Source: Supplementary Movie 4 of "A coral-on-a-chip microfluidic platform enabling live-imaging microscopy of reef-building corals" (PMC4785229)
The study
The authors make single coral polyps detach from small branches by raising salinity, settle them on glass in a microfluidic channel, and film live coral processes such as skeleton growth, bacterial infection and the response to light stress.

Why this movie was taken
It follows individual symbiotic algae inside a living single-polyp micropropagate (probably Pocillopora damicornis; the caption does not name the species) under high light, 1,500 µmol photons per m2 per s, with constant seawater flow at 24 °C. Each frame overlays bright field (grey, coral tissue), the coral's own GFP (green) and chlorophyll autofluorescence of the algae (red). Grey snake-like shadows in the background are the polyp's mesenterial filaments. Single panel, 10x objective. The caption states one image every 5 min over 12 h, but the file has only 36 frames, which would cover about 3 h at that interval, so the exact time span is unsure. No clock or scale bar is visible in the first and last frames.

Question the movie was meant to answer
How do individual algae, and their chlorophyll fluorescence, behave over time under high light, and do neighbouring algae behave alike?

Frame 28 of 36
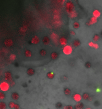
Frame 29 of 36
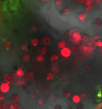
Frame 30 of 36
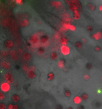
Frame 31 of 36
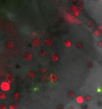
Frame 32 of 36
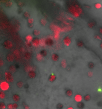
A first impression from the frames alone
The moving fold may pick off a strongly fluorescent alga while leaving its partner behind. Frames show the disc holding its place from frame 17 to 30. The fold's crowd lies directly against it at frame 29. At frame 30 it is less round and has bright fold material around its partner. At frame 31 it is gone, while the partner and third neighbour remain sharp and in place, with no dark remnant. Known: corals can expel algae, and mesenterial filaments are digestive, phagocytic tissue. Inference: contact with a filament or fold may remove a damaged or loosened alga selectively. Earlier fold passes, such as frames 19 and 21 to 24, did not remove it, so attachment may have weakened first.

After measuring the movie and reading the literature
Bright alga vanishes after a crowded tissue fold passes
In one light-stressed coral polyp, one very bright alga disappeared within about five minutes of algae-laden tissue overlapping it while its neighbour stayed; this loss is already the paper's own example, and a single event at this frame rate cannot show that the tissue picked the alga off.

The decisive test cannot be run: nobody can see from this movie whether tissue grips the alga, because frames are about 5 min apart and overlap is a 10x projection. What can be counted is weak: 1 of 3 followed bright-cell losses came after a rise in red material around the cell.

The disappearance itself is real. The bright disc is tracked in frames 16-30 and absent in 31-36. Its site is then at most 4% darker than background while three neighbours are 34-48% darker. The partner stays. Red material did crowd the disc at frames 29-30, with the largest rise at frame 29 (0.64 above its own median). Frame 30's rise, 0.21, equals frame 19's, which the disc survived. A shape change and a sideways pull are not supported.

Does overlap go with loss? Among bright cells, four frames had overlap; two precede the one loss under study and two did not lead to loss. The other two losses happened without a red rise. Among six patchy cells, none was lost in 18 overlap frames. One result goes the other way: the earlier bright cell at (24,96) was shaded to 0.56 of its median in its last frame, so algae-free tissue may have passed it. The cell lost after frame 22 had neither. If only bright, loosened algae can be removed, the patchy survivors would not contradict pick-off; the numbers are too small to tell.

The source paper uses this very pair as its example: Fig. 4d shows frames 13, 16, 28 and 31 (matched by eye, labelled 09:00-10:30), and Fig. 4f plots the rise and end of the lost alga and the persistence of its partner. The text calls the loss highly selective. It does not discuss the fold in the passages read, and the figure skips the two overlap frames.

Filaments digesting algae already released into the cavity is described through a citation in PMC4262390, and expulsion of naked algae dominates loss in stressed anemones (PMC4847765). What is left as new is one coincidence in time. I read it as ordinary loss of a light-damaged alga, with moving tissue or flow perhaps carrying it away; that cause is inferred. Fast 3D imaging counting departures with and without contact would decide.

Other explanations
(1) Direct, selective pick-off by filament or fold, about 0.15. For: timing in 1 of 3 losses by red surround, 2 of 3 if shading is allowed; patchy cells are never lost (0 of 18 contact frames), which would fit selectivity for bright cells. Against: D2 lost without red rise or shading; D1 itself survived frame 19 and the left-edge disc survived frame 27; shading alone is often survived (left-edge disc 31, 34; S2 29, 34); capture unseen. (2) The alga or its host cell was already loose and moved off by itself or with contraction, about 0.2. For: D2 shifts about 10 px before it is gone. Against: no in-between position seen for D1. Not separable from expulsion here. (3) Lysis, pigment collapse or focus loss, about 0.05. Against: no ghost or dark body for six frames. For: bright bodies near the lower edge appear and vanish between frames, so absence may also mean movement.

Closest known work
Nearest: PMC4785229 (source, opened): same alga, same loss, same surviving partner; left as new is only the time coincidence with the fold, n = 1. PMC4262390 (passages opened): corals expel damaged algae under thermal stress, and it cites Titlyanov et al. 1996 (not opened) that algae exocytosed into the cavity are phagocytosed at mesenterial filaments; differs because algae are released first, with no live single-cell view. PMC4847765 (passages opened): in Aiptasia, expulsion of naked algae dominates loss except in cold shock. PMC6592900 (passages opened): live algal expulsion from an Aiptasia larva in a microfluidic trap; other animal and stressor. PMC6462045 (passages opened): Pocillopora infection, not this mechanism.

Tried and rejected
Focus or shadow loss: neighbours 34-48% dark while the site is at background. Relocation in field: no matching disc in 31-36. Deformation before loss: not distinctive. Pulling: within earlier range. Contact as a general predictor: not supported, 2 bright-cell losses without red contact and 0 of 18 patchy contact frames lost. Limits of that test: 0.2 threshold chosen after seeing the movie, frames within a cell not independent, patchy cells use fixed positions, neighbours not masked for D0, D2 and edge discs, algae-free tissue missed by the red index. An earlier 1-in-91 ranking of D1's last two frames in unmasked data is dropped: post hoc, and with masking frame 30 only equals frame 19. Movie 3: too coarse. Searches: checks.

